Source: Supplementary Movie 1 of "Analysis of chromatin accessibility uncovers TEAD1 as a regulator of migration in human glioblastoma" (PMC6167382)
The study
The authors work with patient-derived, low-passage, IDH-wildtype human glioblastoma cells. They use CRISPR-Cas9 to knock out the transcription factors TEAD1 or TEAD4 and compare cell behaviour, including movement, with sham-edited cells (guide RNA against the non-human GFP gene).

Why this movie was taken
It is the sham control for the spheroid assay. Spheres were grown for 1 week in serum-free, low-adherence conditions, then placed on poly-D-lysine, with or without laminin (which one is not stated for this movie), in serum-free medium without EGF or bFGF. The line is probably G-13063, used for the main experiments, but this is not stated for the movie. Live cells were imaged in an In Cell Analyzer 2200; the frames are greyscale, apparently transmitted light, with no fluorescent marker. Single panel, 30 images at 1 h intervals, described as 0 to 30 h. No clock or scale bar is visible in the frames supplied; the scale is not given.

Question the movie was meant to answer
What do a control spheroid and its cells do over time after being placed on the coated surface?

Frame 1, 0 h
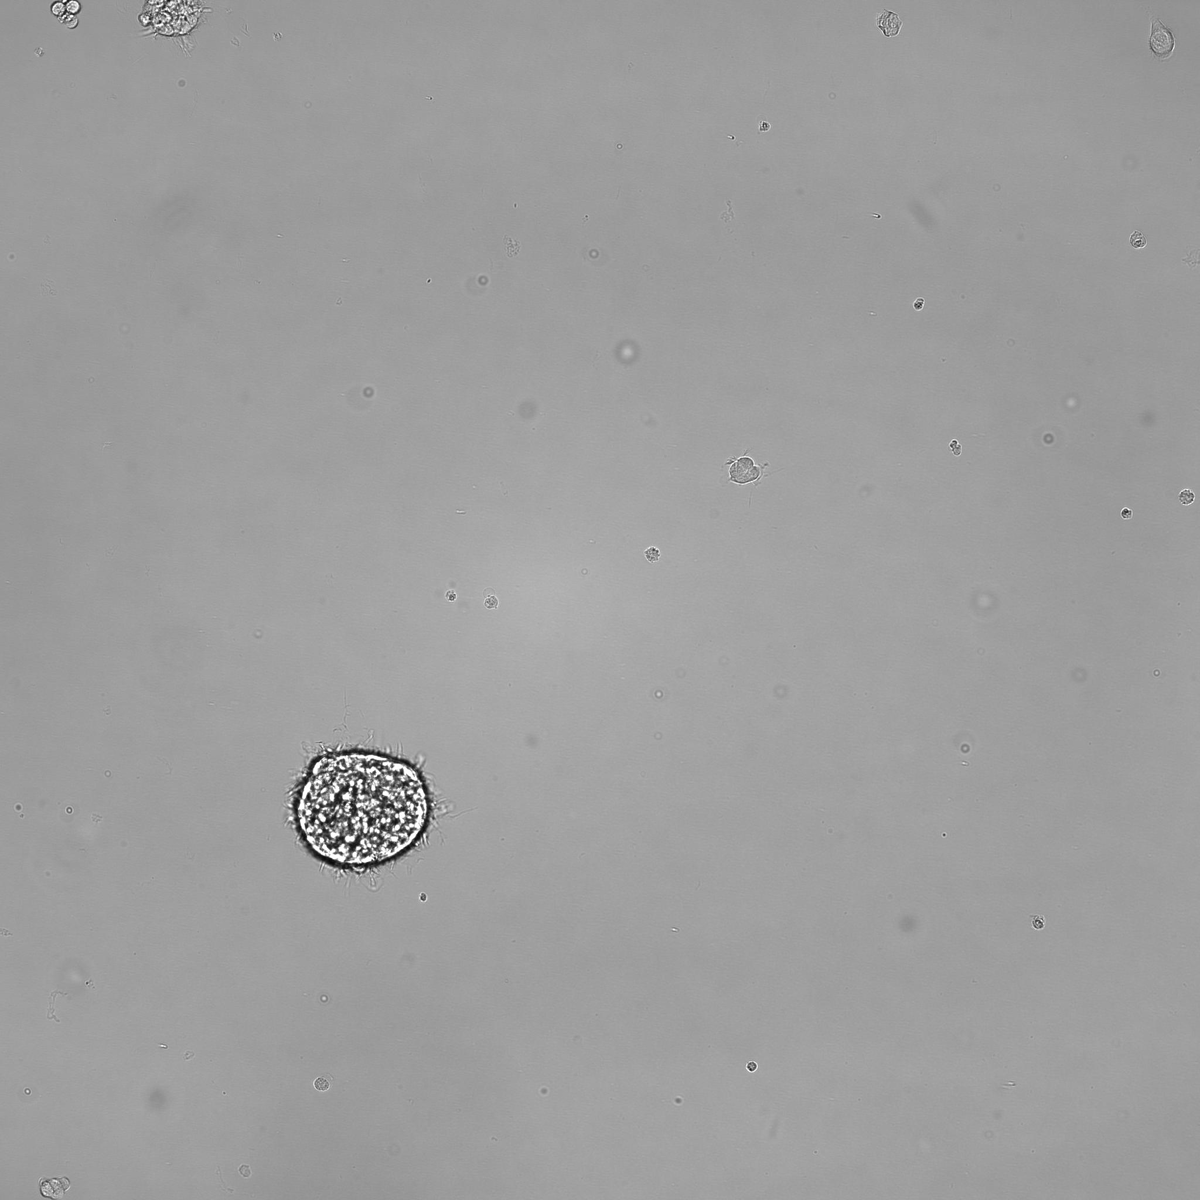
The spheroid is a ball of glioblastoma cells that, after a week without a surface to grip, hold together by cell-cell adhesion and probably matrix of their own making. Placed on a coated surface, such cells can exchange that cohesion for traction: actin pushes out filopodia and lamellipodia, adhesions anchor them, and myosin pulls the cell body after. Poly-D-lysine binds cells mainly by charge, whereas laminin, if present here, would also engage integrins. With no EGF or bFGF added, any outward movement must rely on the cells' own programme and the substrate. TEAD1 and TEAD4, transcription factors that partner YAP/TAZ, are intact in this sham control, so it sets the baseline for the knockouts.

The spheroid has already attached but its cells have not dispersed. It remains a compact, rounded, multilayered mass, thick enough to refract light strongly, yet its rim cells extend a fringe of fine processes in all directions, with a few longer ones and small, thin lobes that are probably early lamellipodia. No cell body has clearly left, so the rim is probing before migration. A smaller cluster at the field's edge bears similar processes; the scattered single cells are mostly round, some perhaps dying, and were probably shed during plating.

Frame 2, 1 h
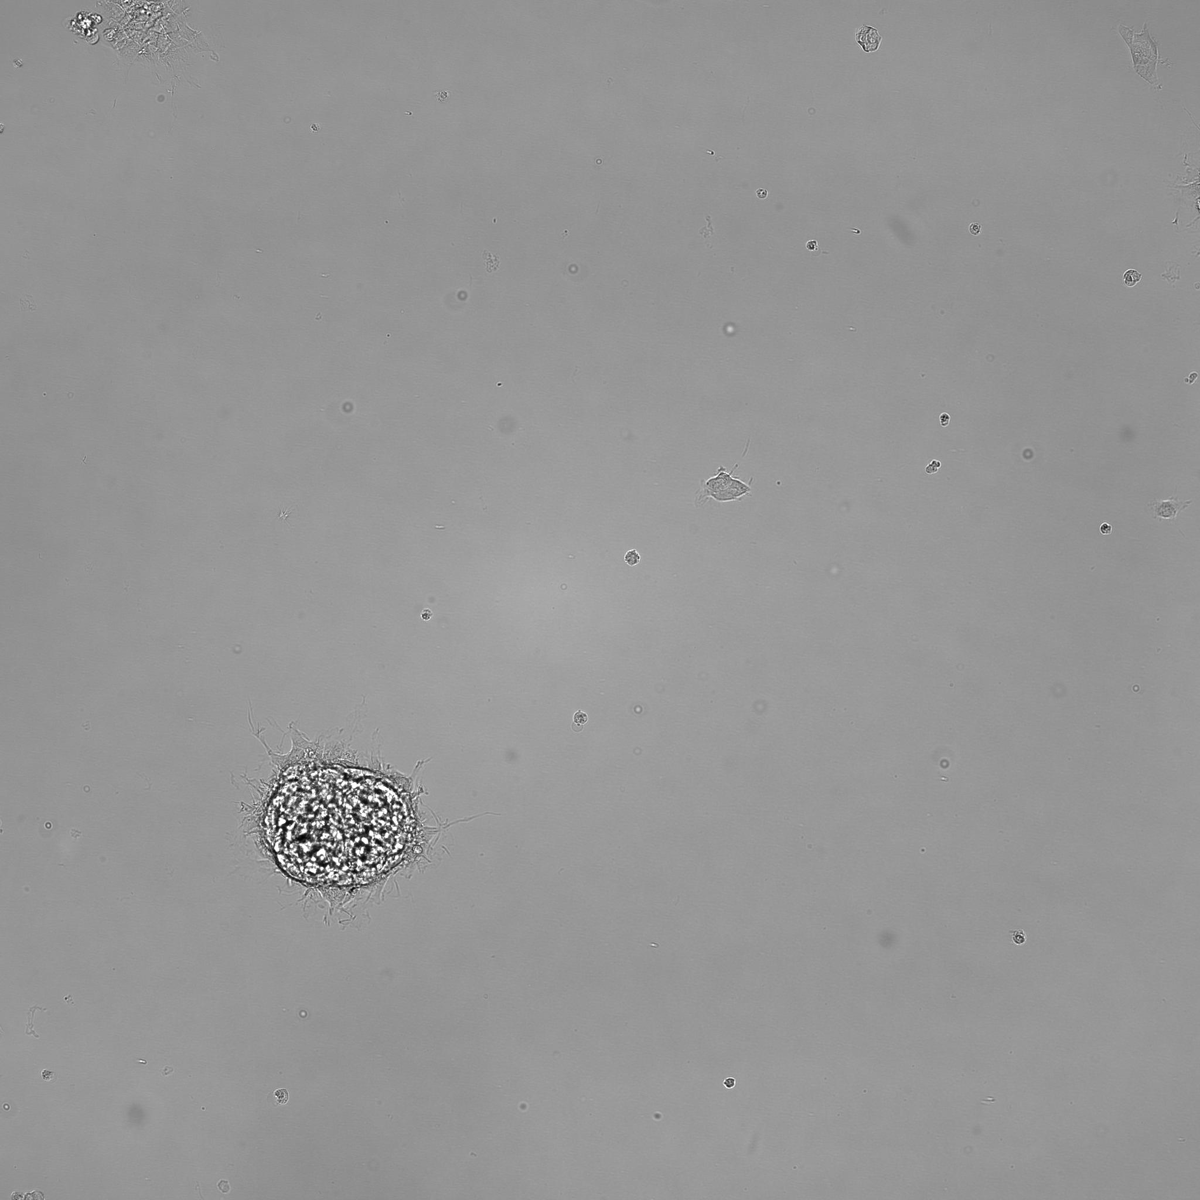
The spheroid is moving from probing to spreading: its rim cells now lay thin sheets onto the substrate while the core stays cohesive. The short fringe has become broader lamellae with longer, branched processes, most developed along one shoulder, and one process reaches well beyond the rest. The mass is slightly wider and its steep refractile rim has softened, as expected if the edge is flattening, though a focus change could contribute. Branched actin probably drives the sheets and bundled actin the processes, with new adhesions holding them. Within an hour, this probably relies largely on machinery already made. No cell body has clearly left.

The smaller cluster has flattened much further, probably because more of its cells touch the substrate and fewer neighbours hold each one back. Several isolated cells or small groups have also turned angular and sent out processes, so these, at least, are viable; others remain round. The substrate therefore supports spreading without added EGF or bFGF, and spheroid cohesion probably sets the slower pace.

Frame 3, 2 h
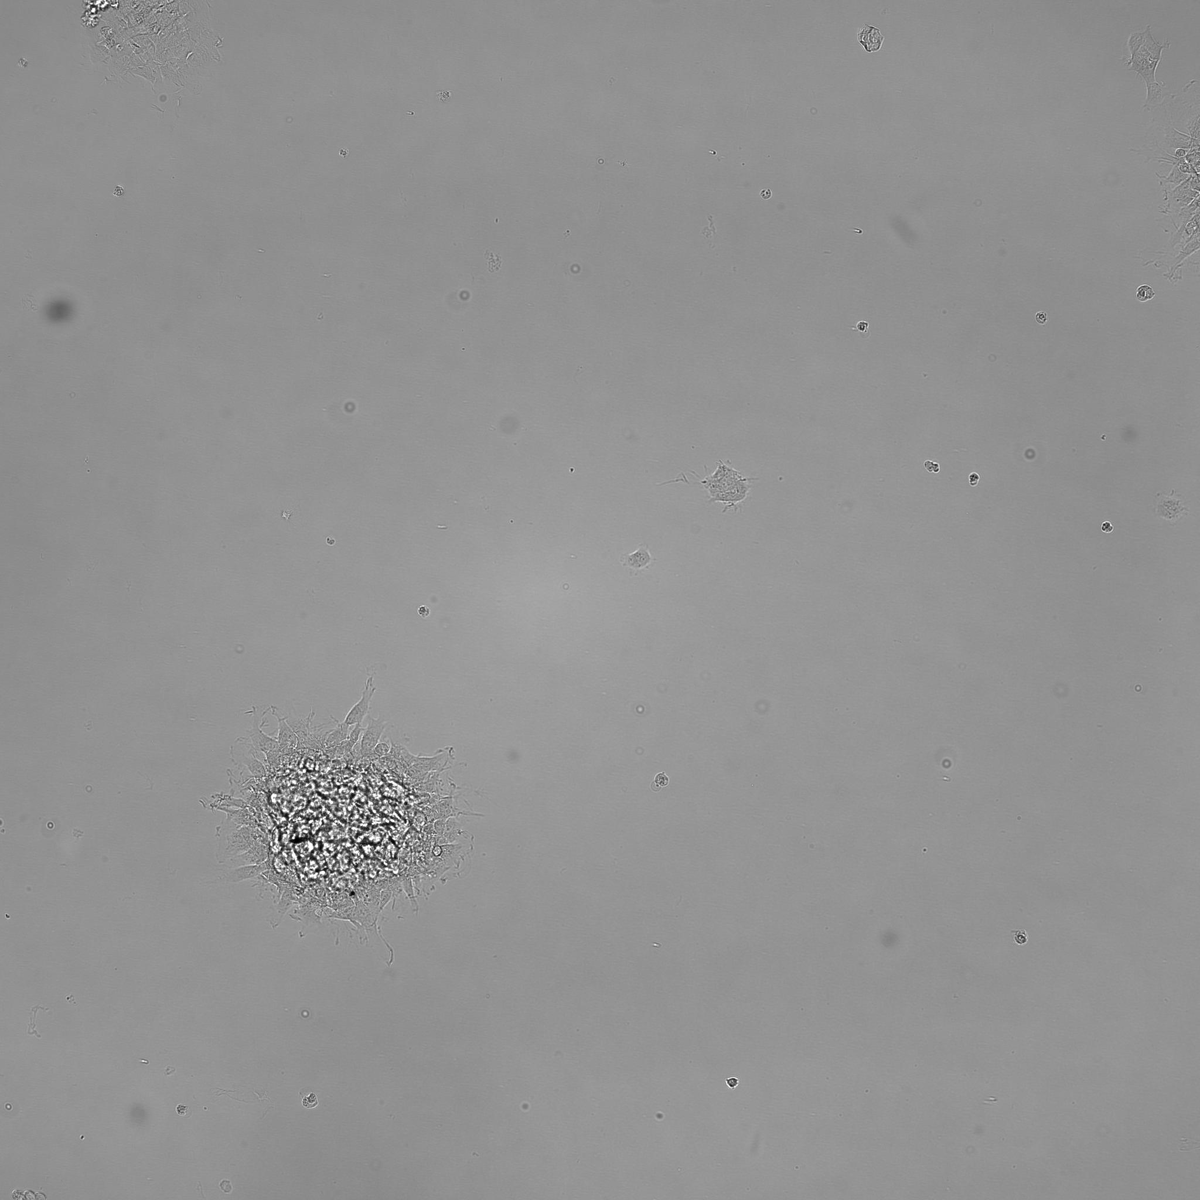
Rim cells have begun to move their bodies out onto the substrate. The fringe of processes has become a nearly continuous skirt of flattened, radially pointing cells, with one spindle-shaped cell leading but still touching its neighbours. The smooth refractile boundary has broken up and the core is dimmer, so the spheroid is probably thinning as lower and outer cells spread. One hour is too short for division to explain this; traction is probably beating cell-cell adhesion at the rim, rather like a droplet wetting a surface. The outward bias may reflect free space ahead and crowding behind.

The smaller cluster is now almost flat, and a second one at the opposite edge has spread into view. The isolated angular body, probably two or three joined cells, has lost its long process and extended another on a different side, so away from the spheroid these cells probe without a fixed direction. One formerly round single cell has flattened, showing that some round cells were simply slow to attach; others have shifted position while still round, probably drifting unattached.

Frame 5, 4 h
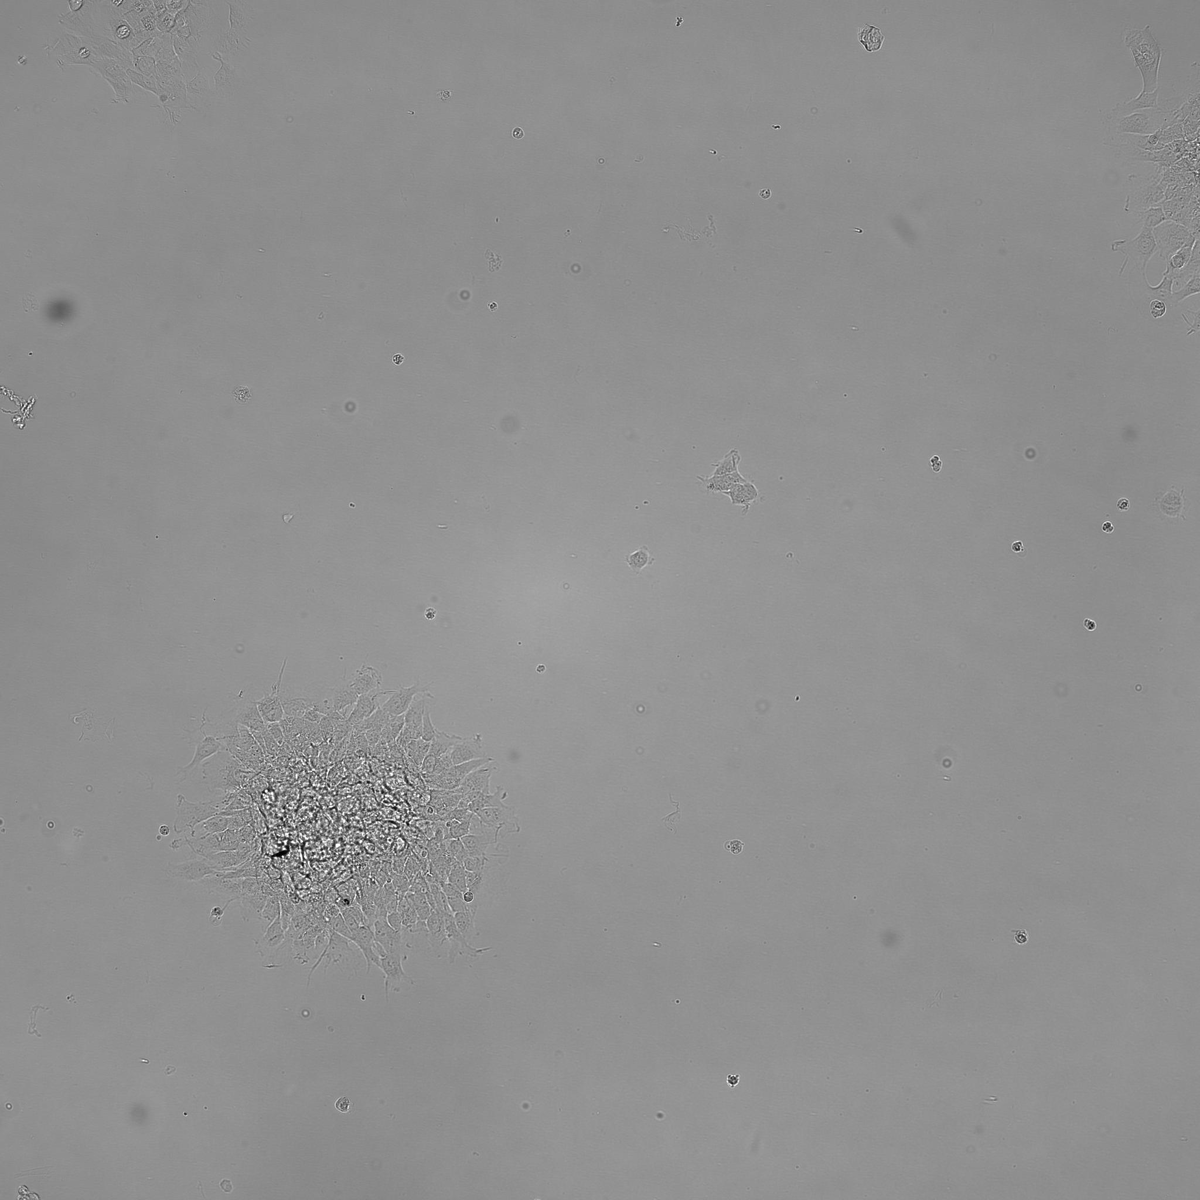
The spheroid is now feeding cells from its mass into a spreading monolayer, so outward movement has passed from the rim to the layers behind it. The skirt has deepened from about one cell to several, with outer cells pointing radially and mostly touching. The refractile core has thinned and retreated, most clearly along one lower flank where individual flat cells are now resolved. Redistribution explains this better than division. Front cells probably pull through cell-cell contacts while followers gain their own substrate grip. The spindle-shaped leader did not escape: its neighbours caught up, while another cell on a different shoulder is almost free. Cohesion is therefore loosened rather than lost.

The small clusters have little piled material left and are opening into loose sheets, consistent with size setting the pace of unpacking. The small isolated group now shows boundaries between two or three flat, still-joined cells, so even this little clump spreads before it separates. The single cell near it stays spread with short processes but has hardly moved, so attachment alone does not set a cell travelling.

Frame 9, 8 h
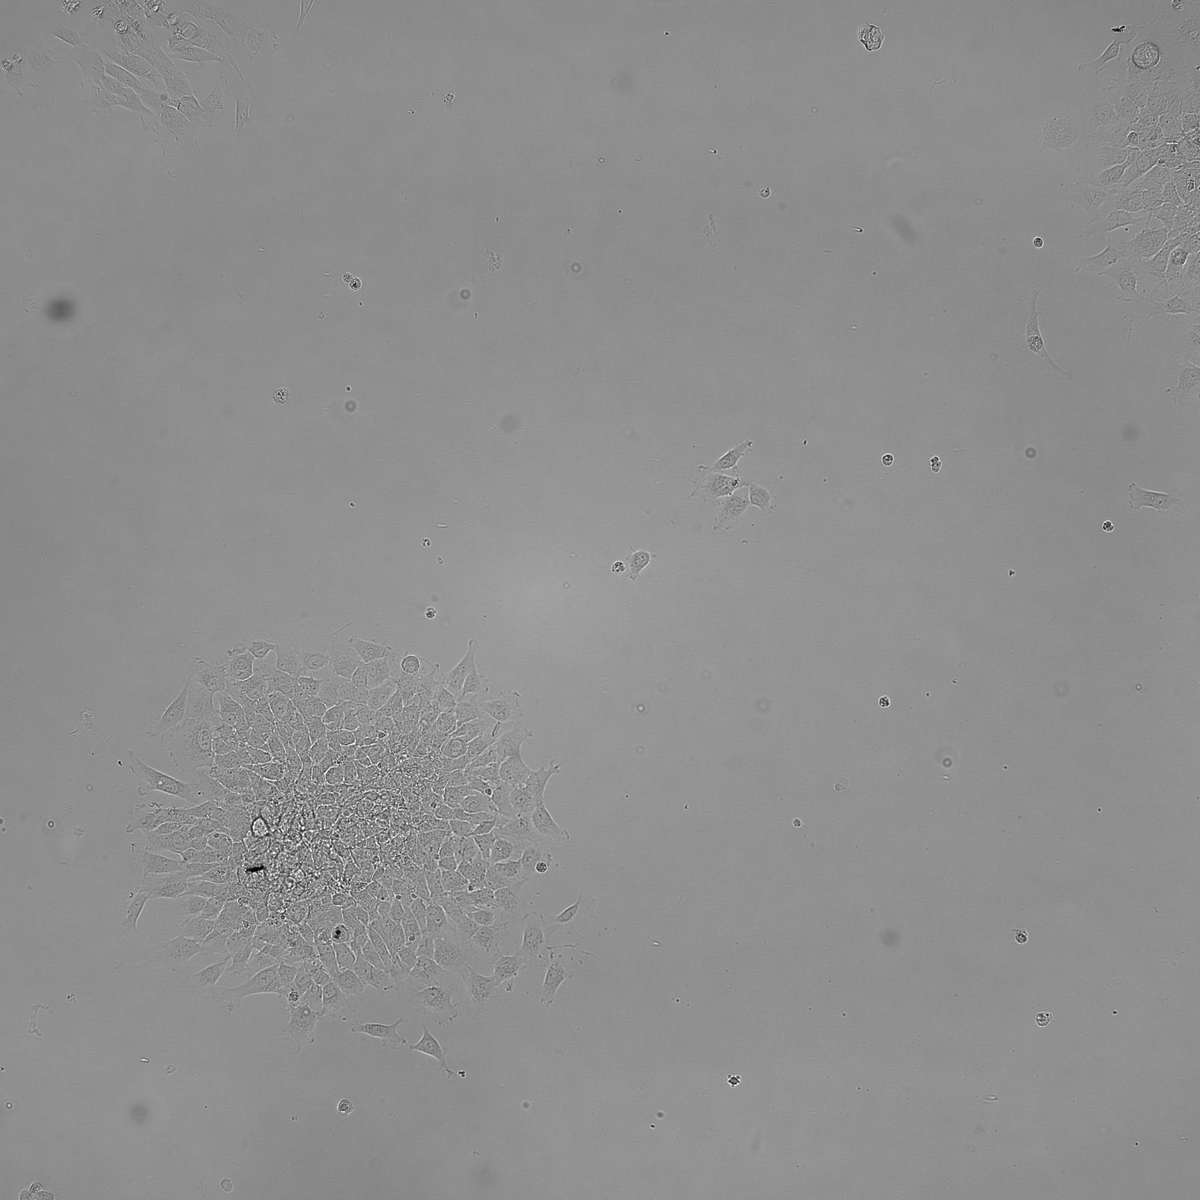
The spheroid has nearly unpacked into a monolayer, and its first cells have broken contact. The sheet is about a third wider, while the refractile core has faded steadily to a thin, off-centre remnant. Cells behind the rim now look polygonal and closely packed, probably because neighbours surround them; rim cells with free space stay elongated or fan-shaped. A few spindle-shaped or triangular cells have separated along the lower flank, where traction has probably overcome the last cell-cell adhesions. Escape remains the exception: most cells still advance together.

Leading is temporary. One spindle-shaped cell pushed well past the rim, and an hour later a round cell sat in its place, probably the same cell rounding for mitosis, though detachment could look similar. A large round cell in a neighbouring cluster is also a mitotic candidate. No division is resolved, so redistribution still best explains the spread.

The small group has loosened into about four cells, and a bipolar cell now lies free of the neighbouring cluster, so the cells can polarise without neighbours.

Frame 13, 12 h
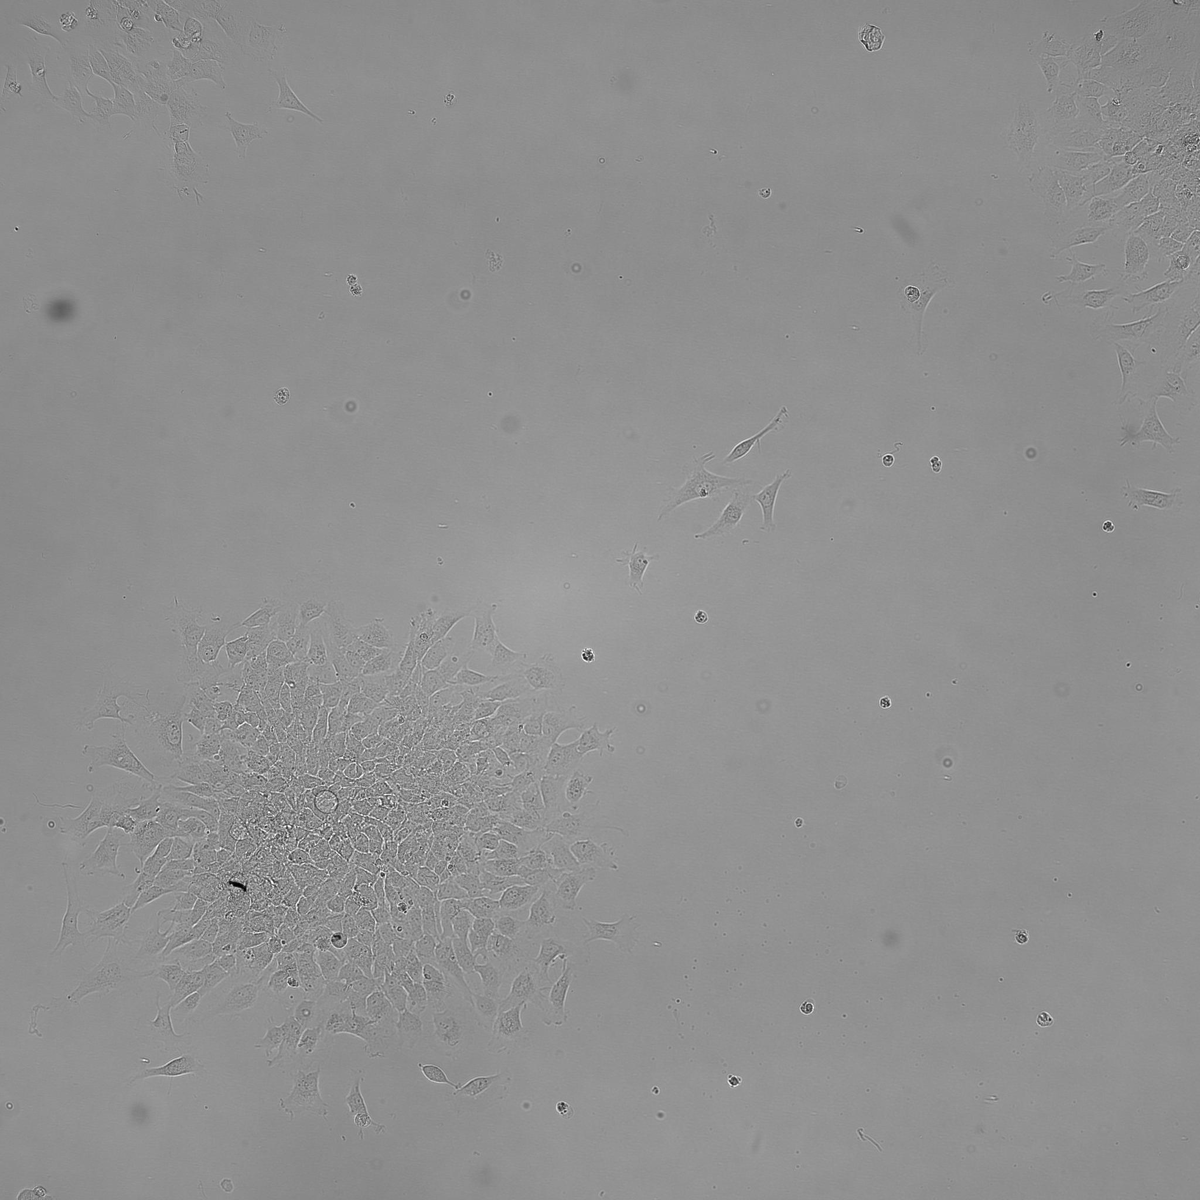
The sheet is shifting from cohesive spreading toward dispersal. It has widened by roughly another quarter, and its last piled-up core has flattened so far that cell outlines show almost to the middle. With little stacked material left to supply the edge, further spread must come mainly from cells moving apart. Gaps now open between rim cells, especially on the flank nearest the old core remnant and below it, where spindle-shaped and triangular cells lie free. Free space and contact repulsion probably bias them outward, though loosened adhesion alone could do the same.

The small group shows this without a crowded core: its four rounded, touching cells have elongated and drawn largely apart. The bipolar cell near the neighbouring cluster has travelled several cell widths away, while another isolated cell barely moved, so motility differs between cells.

Cells are almost certainly dividing too. In the lower sheet a flat cell gave way at 11 h to a touching pair of small, smooth round cells, and by 12 h flat cells lay in their place, as respreading daughters would. The rim leader that was round at 8 h is spread again, and a large round cell now sits mid-sheet. Such events are too few to drive the expansion.

